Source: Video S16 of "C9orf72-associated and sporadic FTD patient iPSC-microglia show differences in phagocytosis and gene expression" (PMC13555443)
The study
The authors make microglia (iMG) from induced pluripotent stem cells of healthy donors and of patients with behavioural variant frontotemporal dementia, either sporadic or carrying the C9orf72 repeat expansion, and compare their pathology, function and gene expression.

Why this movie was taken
It belongs to the phagocytosis assay. If it is Video S16, it shows line Ftd_6, from a carrier of the expansion, kept 24 h without serum beforehand. Human iMG in monoculture were given zymosan-coupled pH-sensitive (pHrodo) particles in serum-free medium. Single panel: brightfield in grey with the red channel overlaid in orange-red; the particle dye fluoresces more strongly in acidic surroundings, such as lysosomes. IncuCyte S3, 20x objective, one image every 30 min; printed clock runs from 0 to 7 h. Scale bar 200 µm; field 0.53 x 0.40 mm.

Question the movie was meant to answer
Do these cells take up the particles, how does the red signal vary over time, and does cell shape change?

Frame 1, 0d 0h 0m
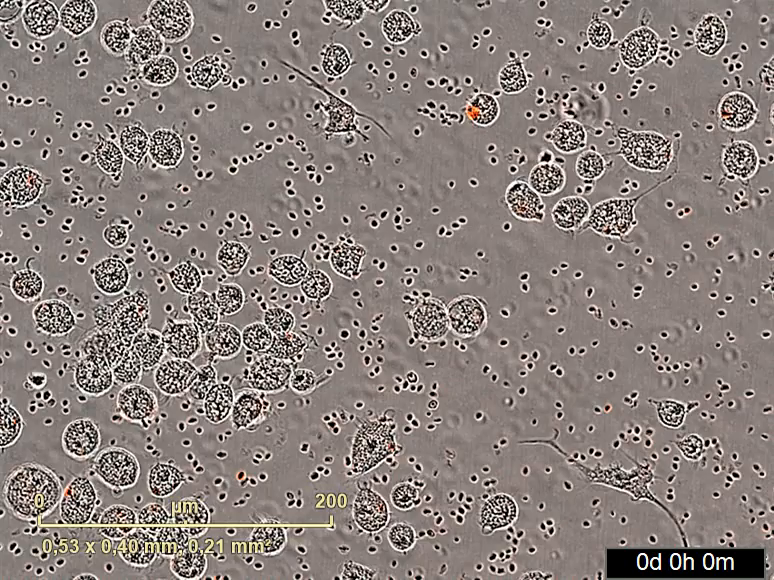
These human microglia are professional phagocytes meeting a yeast-like meal, and they have barely begun to eat. Zymosan is yeast cell wall, rich in β-glucan and mannan. In macrophages and microglia, receptors such as Dectin-1, TLR2 and complement receptor 3 are known to bind it. Actin then pushes membrane around the particle, and the sealed phagosome is acidified by the V-ATPase and by fusion with lysosomes. The pHrodo signal therefore reports that acidification, later than binding or engulfment; the experiment asks how quickly and fully these cells get there.

At the clock's zero, most oval particles, a few micrometres long, still lie dark and free between the cells, while some touch cell margins. Only a few cells carry pHrodo spots, the strongest at the edge of one round cell, so a few particles may already be acidified; weak specks on free particles suggest some baseline fluorescence.

Most microglia are round, about 20–30 µm across, densely granular and often clustered, with short spikes or ruffles at some edges. A few extend long, thin processes. The rounding could reflect weak adhesion or, if this is the starved line, serum withdrawal; the granules are probably vesicles and vacuoles, but brightfield cannot identify them.

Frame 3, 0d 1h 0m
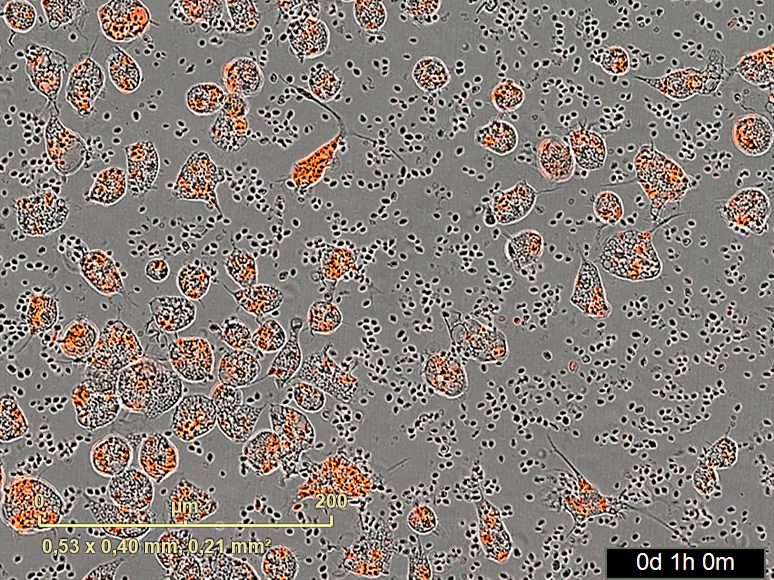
The microglia have moved quickly from contact to acidified cargo. Within the first half hour most cells gained pHrodo spots, and by one hour nearly all carry them. The free particles stay almost entirely dark, so the signal reports acidic compartments inside cells. Acidification therefore became visible in under 30 minutes in most cells; engulfment may have begun before the clock's zero, because some particles already touched cells then. No serum opsonins are supplied, so direct recognition is likely, probably through Dectin-1, which accounts for nearly all zymosan uptake in mouse peritoneal macrophages (PMC2583056).

Load differs between neighbours: the thin-processed cell that lacked clear signal at zero is now packed with it, while some clustered cells show only a few spots. Contact with particles or maturation speed could explain this. Uptake has not exhausted the meal; more free particles lie between cells than at zero, because many settled during the first half hour.

Many cells have also become teardrop-shaped or polygonal with short protrusions, so the initial rounding was at least partly reversible. Zymosan-triggered actin remodelling or recovery of adhesion could drive this.

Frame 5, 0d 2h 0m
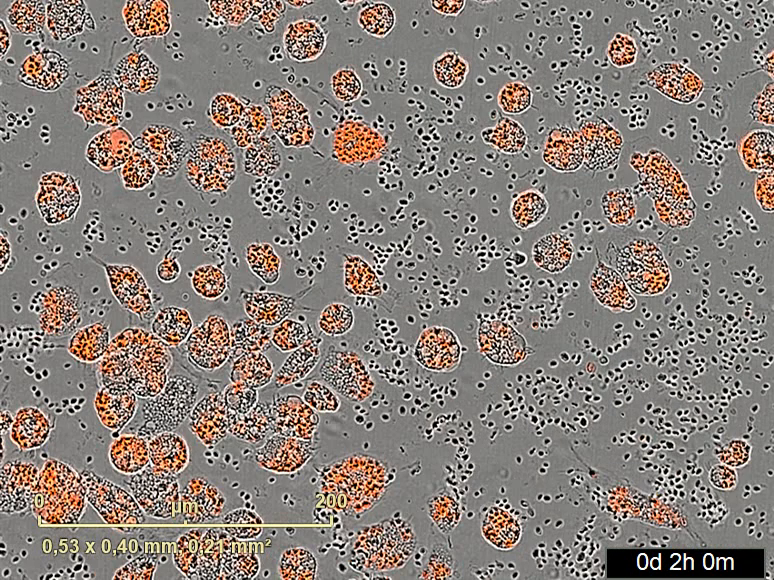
The microglia are now loading up, and this hour holds the steepest rise of acidified cargo so far: between 1 h and 1 h 30 min the labelled share of cell area roughly doubles, then it levels off. Cells that held scattered spots at one hour now carry them through much of the cell body. Particles have thinned out around the crowded cells while cell-poor areas stay densely strewn. That local depletion supports real uptake, limited by what each cell can reach. Some cells, including one pale, granular cell in the large cluster, still show little signal; their granules may be unacidified particles or the cells' own vesicles.

Shape has swung back toward compact. The heavily loaded cell withdrew its long processes within half an hour and became broad, and many teardrop cells rounded up, though a few stay elongated. Membrane and actin spent on phagosomes could explain this, as could reduced adhesion.

One cell that showed a smooth, unlabelled area at 1 h has a diffuse glow by 1 h 30 min and holds a smooth, evenly labelled sphere of about 13 µm at 2 h. A large vacuole that became acidic, or fused with phagolysosomes, would explain this, though an overlapping or damaged cell is possible.

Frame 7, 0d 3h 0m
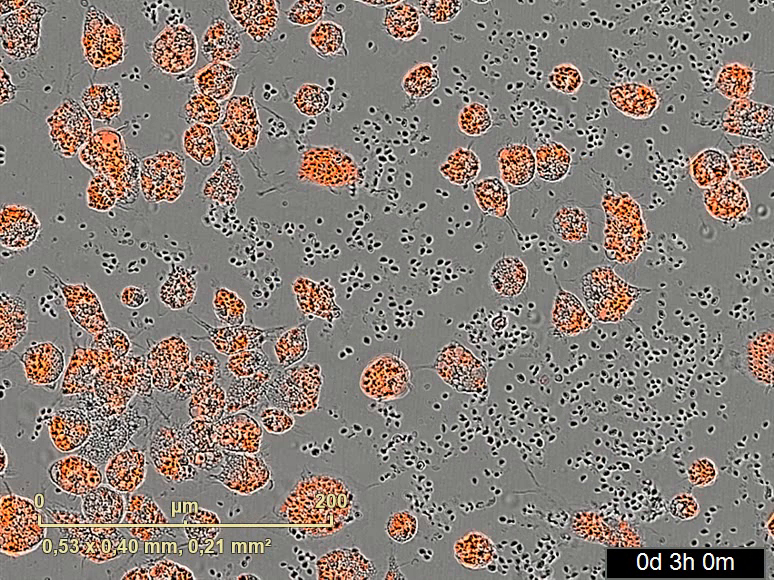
The microglia are still hunting and eating, and the feeding now comes in visible steps. A round cell just above the large cluster met a clump of free particles by 2 h 30 min. By 3 h most of that clump is gone, and the cell is crowded with dark granules and shows fainter pHrodo. It has probably swallowed a batch not yet acidified, or particles on its surface hide older cargo. Most other cells gained or held signal, so acidification is keeping pace overall. The pale cell in the cluster stays almost unlabelled, making a brief maturation delay less likely there.

The compact shape did not last: some cells sprout spikes or tapered processes, and one round cell now sends a branched process toward particles. A large cluster cell flattened among its neighbours. Cycles of actin-driven spreading and retraction probably explain this; thin strands on the bare substrate may be retraction fibres. The smooth labelled compartment persists, consistent with a large phagolysosome.

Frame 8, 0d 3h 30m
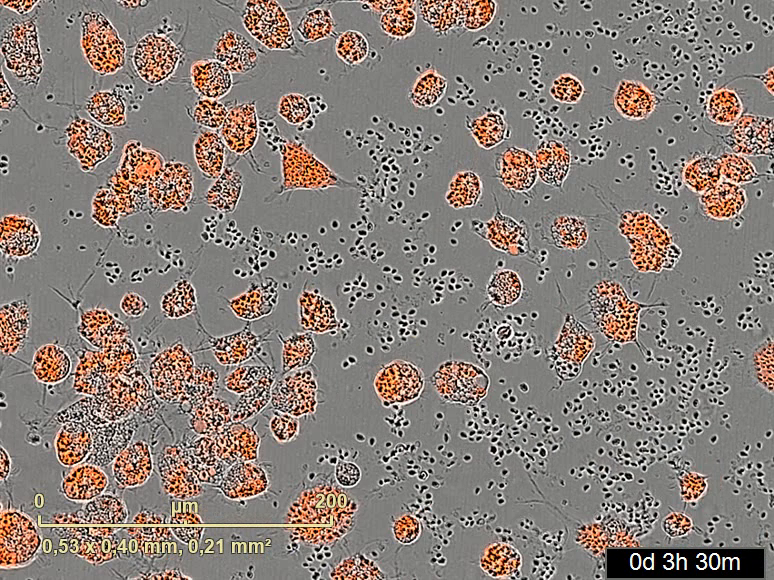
The microglia now move onto fresh particles while still acidifying older ones, and several cells show both stages at once. A kidney-shaped cell crawled nearly 20 µm, leaving thin strands, probably retraction fibres, behind it. Its leading edge carries a bulge of dark particles, while pHrodo fills the body. A teardrop cell above the large cluster likewise moved toward particles and now has a cap of dark ones along its front. Such cargo is probably bound or newly engulfed; brightfield cannot tell which.

The round cell that had just cleared a clump now shows stronger pHrodo, though less than before its meal, supporting a swallowed batch that is still acidifying.

The heavily loaded cell has pulled into a triangle with tapered ends, so a large meal does not block cytoskeletal remodelling. The cell that sent out a branched process has crawled along it toward the particles and carries a small, smooth labelled area. A rounder neighbour to the right of the large cluster holds a pale, vacuole-like area without signal. Smooth compartments thus exist in both labelled and unlabelled states. The pale cluster cell still lacks clear signal.

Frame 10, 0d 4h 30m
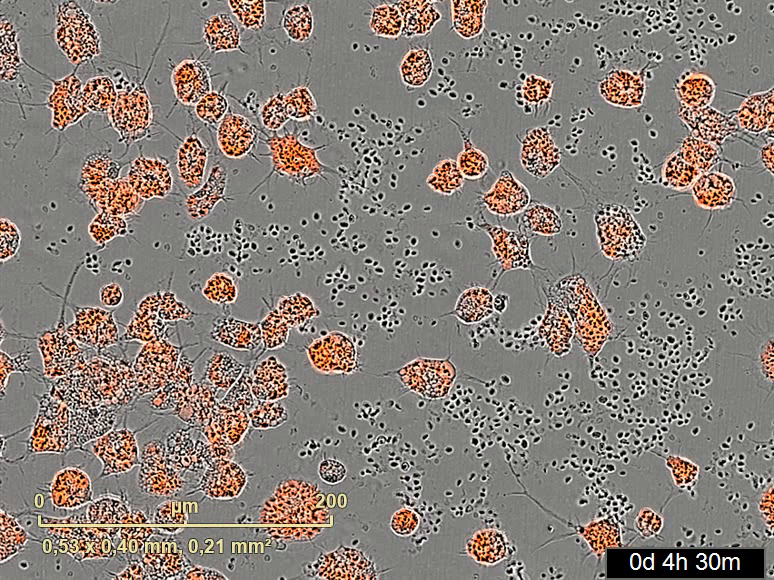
The microglia keep taking in particles after hours of feeding, and one cell now shows cargo at two stages of maturation. The kidney-shaped cell has a rim of dark particles at 4 h that spreads around its edge by 4 h 30 min, while pHrodo withdraws toward its centre and the cell's total signal falls to less than half of its 3 h 30 min level. The rim is probably freshly bound or engulfed cargo, which may also screen older cargo. In other macrophages, phagosomes travel inward from the periphery (PMC5719076).

A weakly labelled round cell reached a particle clump by 4 h. Half an hour later it has moved aside, carrying with it a round, refractile body of about 10 µm, probably a dead cell or fragment. Much of the clump has left its place, but part of it now trails toward a neighbouring pair of cells. The clump was therefore shared or pulled away, not simply eaten by the first arrival.

Many cells now bristle with fine spikes. The heavily loaded triangular cell shortened into a spiky body, and the vacuolated cell became tapered as it crawled, its smooth area now weakly labelled. The pair beside the clump has drawn together. The pale cluster cell remains almost unlabelled.

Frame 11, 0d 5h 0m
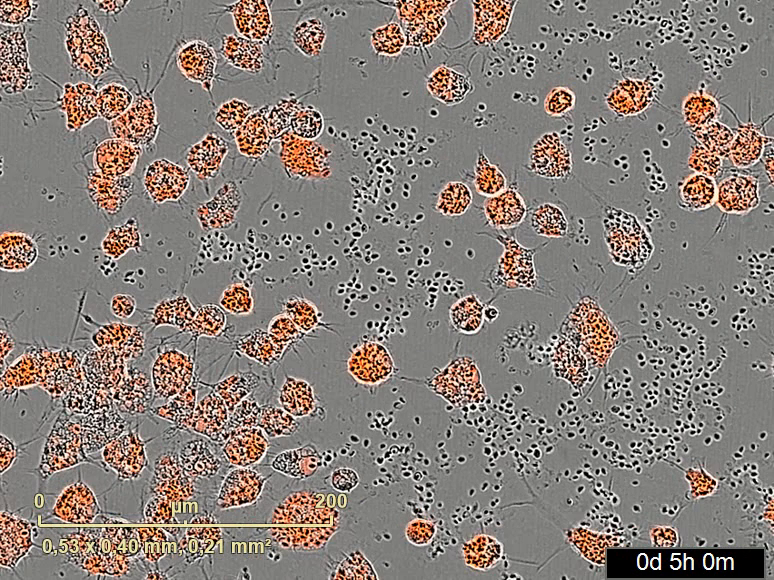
The microglia now feed mainly by moving: nearly all are loaded, and cells beside uneaten particles creep onto them. The round cell right of the large cluster shifted about 15 µm to the edge of a particle-rich area, keeping strong pHrodo. A round cell near the top moved a similar distance and now has dark granules on its particle-facing side and acidified cargo on the other, another case of new cargo at the front and older cargo behind. The kidney-shaped cell goes further: dark granules now crowd much of it and its pHrodo is weaker still.

Food moves too. What remains of the shared clump is strung out toward the neighbouring pair, part of it blurred as if lifted off the substrate. The pair is probably drawing particles in on adhesive protrusions; in microglia eating myelin, filopodia extend and then retract with the debris (PMC6427835).

The vacuolated cell broadened into a triangle among particles; its signal looks diffuse, probably because it flattened. Several cells gathered against the heavily loaded cell, while a small group to its left loosened and released a rounded cell.

Many particles remain free, suggesting that reach limits feeding in places, although fuller cells may also be slowing uptake.

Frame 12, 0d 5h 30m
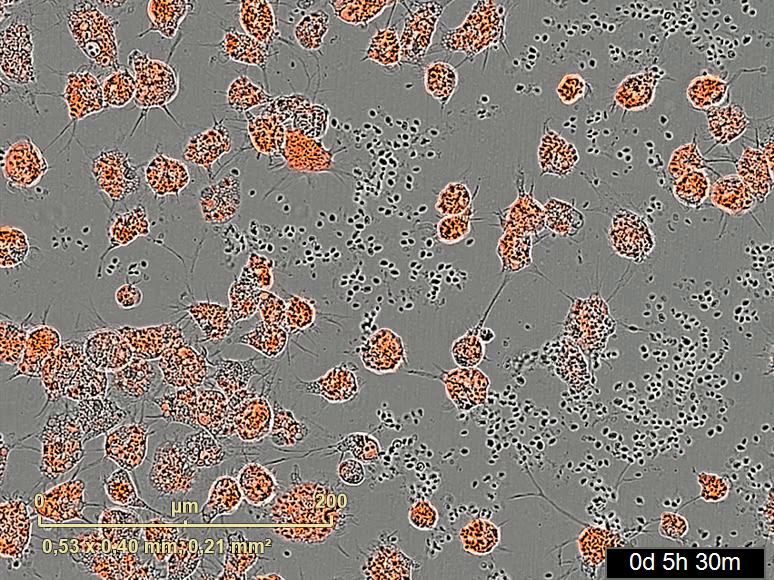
The microglia are still crawling and converting older cargo, but the chase is not always followed by eating. A round cell near the top, with dark granules filling one side at 5 h, now shows pHrodo across its body while its area hardly changed. That supports recently engulfed cargo acidifying within about half an hour. The kidney-shaped cell also looks brighter, but it shrank by about a quarter and its total signal barely changed, so compaction explains the gain.

A tapered, partly labelled cell from the edge of the large cluster advanced about 40 µm to a particle patch, drawing out a long thin tail. Its front holds a smooth labelled compartment. By contrast, a small cell below the loosened group pulled back from a few particles, which remain uneaten, and now has two long processes.

The flattened triangular cell rounded up and its pHrodo is more concentrated, supporting the view that spreading had made it look diffuse. In the pair beside the particle field, the bright cell is dimmer and its neighbour is now packed with dark particles; the clump they share lies against them. New cargo covering or joining older cargo could cause the dimming. The long branched strand near the bottom keeps its place on the substrate, so it is a persistent process or retraction fibre.

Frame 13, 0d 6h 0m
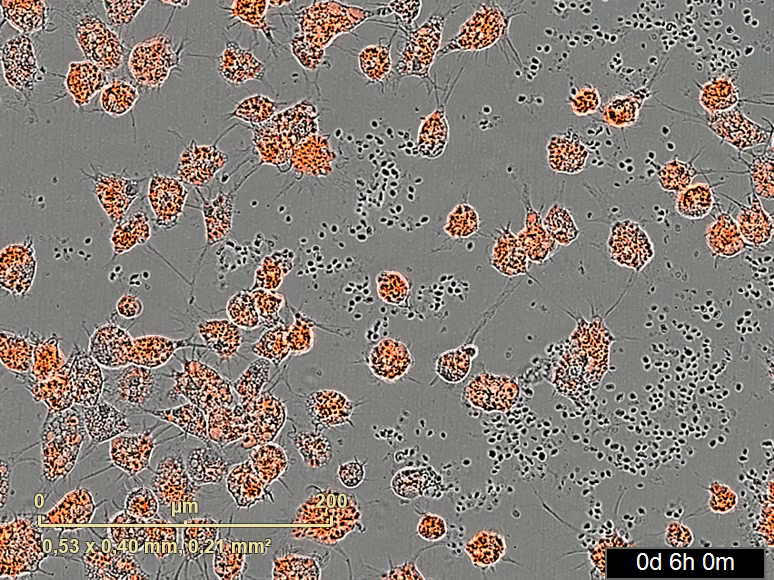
The microglia are still highly motile after six hours, and full cells keep travelling to food. A round, strongly labelled cell now sits in a particle patch that had no cell half an hour ago. It probably came from a nearby touching pair, which is now a single cell, implying a move of roughly 55 µm. Another loaded cell near the top crawled about 30 µm to the edge of a different, larger patch, trailing thin strands, probably retraction fibres, and has dark particles at its front. The tapered cell that left the cluster probably went about 40 µm further, lost its tail and rounded up among particles. It is crowded with dark granules but its pHrodo is weak, so arrival is not yet acidified uptake.

Older meals now acidify: the kidney-shaped cell, dominated by dark granules an hour ago, has regained signal at nearly unchanged size in the last half hour, so compaction no longer explains it. In the pair beside the particle field, the bright cell has also recovered while becoming more compact, and its neighbour stays darker.

Shape still goes both ways: a cell above the cluster stretched into a bipolar form with long processes reaching past a particle clump, while the flattened, heavily labelled cell in the upper group contracted and became spiky.

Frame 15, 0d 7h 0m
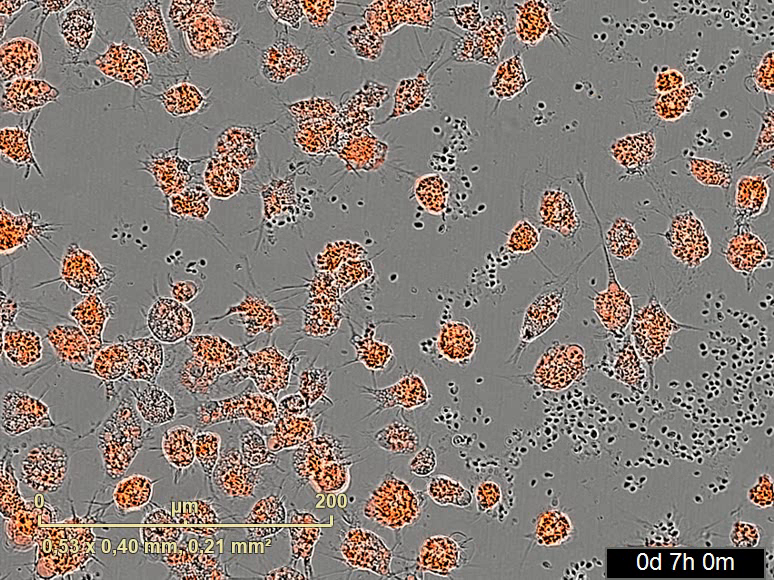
The microglia are still hunting and feeding at seven hours, with nearly all loaded but many particles out of reach. One cell from a touching trio crawled about 60 µm toward the main particle field, drawing out a thin tail about 70 µm long, so stored cargo does not stop migration.

Elsewhere food came to the cell. The bipolar cell above the large cluster kept its place; the particle clump beside it tightened into a compact ball by 6 h 30 min and then moved about 25 µm up to the cell, which lost its long processes and now has particles along its edge. Retraction of processes stuck to the clump probably hauled it in.

Patches also thinned as cells arrived. A small patch visited at 6 h was largely cleared half an hour later, and a round loaded cell now sits in a larger patch whose particles have become fewer and more clumped, consistent with uptake.

The weakly labelled cell that had rounded up among particles has moved off about 25 µm. The particles at its edge are gone, that patch is sparser, and its signal rose somewhat but stays below that of most cells. It probably ate and is acidifying slowly. The pale cluster cell also remains weak, perhaps from poor uptake or acidification.

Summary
These human microglia bind yeast-wall particles, wrap them in actin-driven membrane and acidify the phagosomes, at which point pHrodo brightens. Receptors, actin and V-ATPase are known from other work; the movie shows only the outcome. At 0 h most cells are round and nearly unlabelled, with particles dark and free. Most cells gain pHrodo spots within 30 minutes, and nearly all have them by 1 h. The sharpest rise follows, between 1 h and 1 h 30 min, when the labelled share of cell area roughly doubles, and particles thin out around crowded cells.

From about 3 h feeding depends increasingly on reach. Cells crawl to patches, some with dark particles at the front and acidified cargo behind. Cells that take in a fresh dark batch often dim first and brighten later. At least two clumps are drawn toward cells (4 to 6 h, and 6 to 7 h), so microglia also bring food in. By 4 h 30 min many cells bristle with spikes. Between 5 and 7 h loaded cells travel tens of micrometres. At 7 h nearly all carry signal, countable free particles are down by about two thirds from 30 minutes, and those left lie where cells are sparse.

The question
Largely answered. Uptake is well supported: after 0 h signal is almost confined to cells, free particles stay dark, and particles disappear near cells. The labelled share of cell area is below 1% at 0 h, about 6% at 30 minutes, 13% at 1 h and 30% at 1 h 30 min. It then stays within roughly 23 to 33%, highest near 4 h with a shallow dip around 5 h 30 min to 6 h. So the signal reaches a rough plateau by 1 h 30 min to 4 h; the dip is small and could come from cells spreading, new cargo or focus. These values come from an overlay, so they show timing, not dye amount. Shape clearly changes: round at 0 h, teardrop or polygonal at 1 h, compact at 2 h, spiky or tapered by 4 h 30 min, mixed but still spiky at 7 h, with reversals in single cells. The movie cannot show whether the C9orf72 expansion or starvation matters. Three other unlabelled movies of the paper follow the same rise, plateau and spiky change, but cell density and particle number differ and their lines are unknown here.

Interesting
1. Cells pull clumps toward themselves. One clump moved about 25 µm to a stationary cell that had long processes beside it (6 to 7 h), and another was strung out toward a pair of cells (4 to 6 h). Fairly sure of the movement, less of the mechanism; retraction of sticky protrusions is likely, as microglial filopodia do with myelin debris (PMC6427835). Test with faster imaging, a membrane or actin label and blebbistatin.

2. A fresh dark meal dims a cell before it brightens. The kidney-shaped cell lost about three quarters of its signal between 3 h 30 min and 5 h while dark granules filled it, then partly recovered by 6 h; a round cell did much the same at 3 h. Dark cargo may screen the signal, or acidification may lag. A few cells stay weak throughout, including one in the large cluster. Test with particles carrying pH-insensitive and pHrodo dyes, plus a viability dye; bafilomycin would show blocked acidification.

3. Some cells hold smooth areas that are unlabelled first and evenly labelled later (1 h to 1 h 30 min in one, 3 h 30 min to 4 h 30 min in another), perhaps large vacuoles fusing with phagolysosomes. This deserves attention because macrophages from C9orf72-mutant mice accumulate Lamp1-positive vesicles (PMC6075033). Low confidence, since overlapping or damaged cells could look similar. Test with LAMP1 staining, confocal sections and isogenic corrected lines.

